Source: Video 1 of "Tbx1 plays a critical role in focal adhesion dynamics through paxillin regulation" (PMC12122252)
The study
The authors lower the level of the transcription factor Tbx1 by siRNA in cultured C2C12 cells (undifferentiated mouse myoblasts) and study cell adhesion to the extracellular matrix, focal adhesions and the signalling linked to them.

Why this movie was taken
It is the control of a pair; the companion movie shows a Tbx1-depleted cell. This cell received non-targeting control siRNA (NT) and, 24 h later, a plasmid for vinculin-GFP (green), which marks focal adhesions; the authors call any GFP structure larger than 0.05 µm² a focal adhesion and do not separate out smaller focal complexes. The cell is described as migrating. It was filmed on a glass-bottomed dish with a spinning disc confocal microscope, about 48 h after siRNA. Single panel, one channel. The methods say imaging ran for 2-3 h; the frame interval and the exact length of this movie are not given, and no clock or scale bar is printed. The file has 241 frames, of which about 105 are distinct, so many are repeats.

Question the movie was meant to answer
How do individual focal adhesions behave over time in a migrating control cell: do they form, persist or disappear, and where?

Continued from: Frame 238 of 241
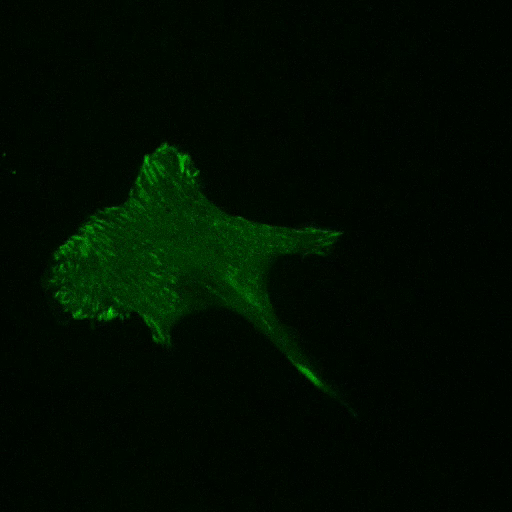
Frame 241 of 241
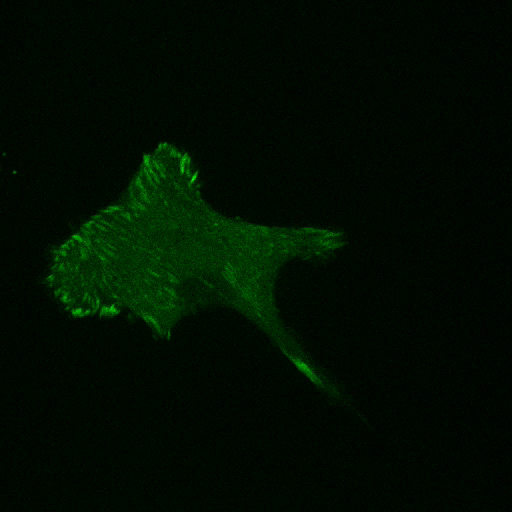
The myoblast ends the movie reinforcing the grip it has gained at the front and corners rather than advancing its foremost edge much further. At the upper corner, the rear-facing spiky contacts have become a strong, straight vinculin streak, as expected of young contacts maturing under tension. The notch just below that corner has filled outward, so its earlier inward pull was brief. The faint rim ahead of the front is mostly gone with little gain of ground, so it probably withdrew, while vinculin has condensed into compact clusters along the lower front. The side corner has broadened, with several parallel streaks, and the margin between it and the tail has filled outward. By contrast, the lower corner has drawn in and lost part of its loop.

At the rear, the main streak is more diffuse and the mid-tail adhesion is dimmer and slightly nearer the body. A thin strand reaches slightly further out than in the previous view, but it recovers only a small part of the length the tail has lost, so most of that shortening was real. In this control cell, adhesions form at protrusions and turn over selectively; the far tail was drawn in, but complete release of the rear was not seen.

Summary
This migrating myoblast couples actin-driven protrusion, inferred here, to the matrix through adhesions that vinculin reinforces, probably as actomyosin loads them. Times are frame numbers: the file holds 25 separate exposures, one every ten frames. If they span the stated 2–3 h, each step is about 5–7.5 min. At frame 1 the cell was broad and gripped mostly at its margin. By frame 41 a sheet had passed the front adhesions, new vinculin patches formed at its edge, and many bypassed ones faded. This cycle repeated through frames 71–131, 191 and 231, with some veils withdrawing (145, 241). The large lower-corner adhesion outlasted many neighbours, weakened from about 71–85, and only its inner streak remained by 101. The rear crept forward almost from the start: relative to the other, fixed adhesions, the main process streak moved about three times its own length toward the front, fastest around 131–161, and the nucleus advanced nearly as far as the front. The streak was brightest near 151, while a mid-tail adhesion appeared by 161 and strengthened until 231. The tail's far end began drawing in after 131, and its far contact was lost at 191. By frame 241 the front had advanced nearly half the starting length of the cell body and the tail was much shorter, but its mid-tail grip still held.

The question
The movie largely answers this for one cell. Adhesions formed mainly beneath new protrusions at the front and corners (frames 41, 116, 131, 191, 231). Most front and mid-cell adhesions stayed fixed to the substrate while the cell moved over them. Some persisted: the lower-corner adhesion for about 10 exposures, the main process streak for more than 20, and the mid-tail adhesion from 161 onward. Many disappeared after the edge passed them (41, 85, 101–116), in mid-cell (131), or where a flank retracted (51, 191). Rear contacts instead shifted forward and faded, while the far-tail contact was lost in one step. Exact lifetimes need the interval, and short-lived contacts are probably missed: non-maturing nascent adhesions in epithelial cells last about 6–7 min (PMC8009661), close to one likely step. The whole-cell vinculin signal nearly doubles, so slow brightening may partly be reporter build-up or focus. One control cell cannot show what Tbx1 does.

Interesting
1. Rear grip seems to pass from the main process streak to a mid-tail adhesion (frames 161–231): one dims as the other strengthens. The cell may hand load between sites rather than detach. The shift is clear; the load transfer is a guess. Photobleached marks on the streak would separate sliding from treadmilling, and traction microscopy or a vinculin tension sensor would test load.

2. Some veils gained vinculin and became lasting ground (176–191, 221–231), while others withdrew (145, 241). Reinforcement may decide a protrusion's fate, or merely follow it. The difference is moderately certain because the veils are faint. Co-imaging membrane, paxillin and vinculin, with local Rac activation, could test the order.

3. The side corner became a pointed arm, retracted, then re-extended with several parallel streaks (191, 206, 221–241). It may be a competing protrusive pole that slows advance. Its behaviour is clear; its role is uncertain. Rac/Rho sensors, or laser-severing the arm and tracking the front, could test this.

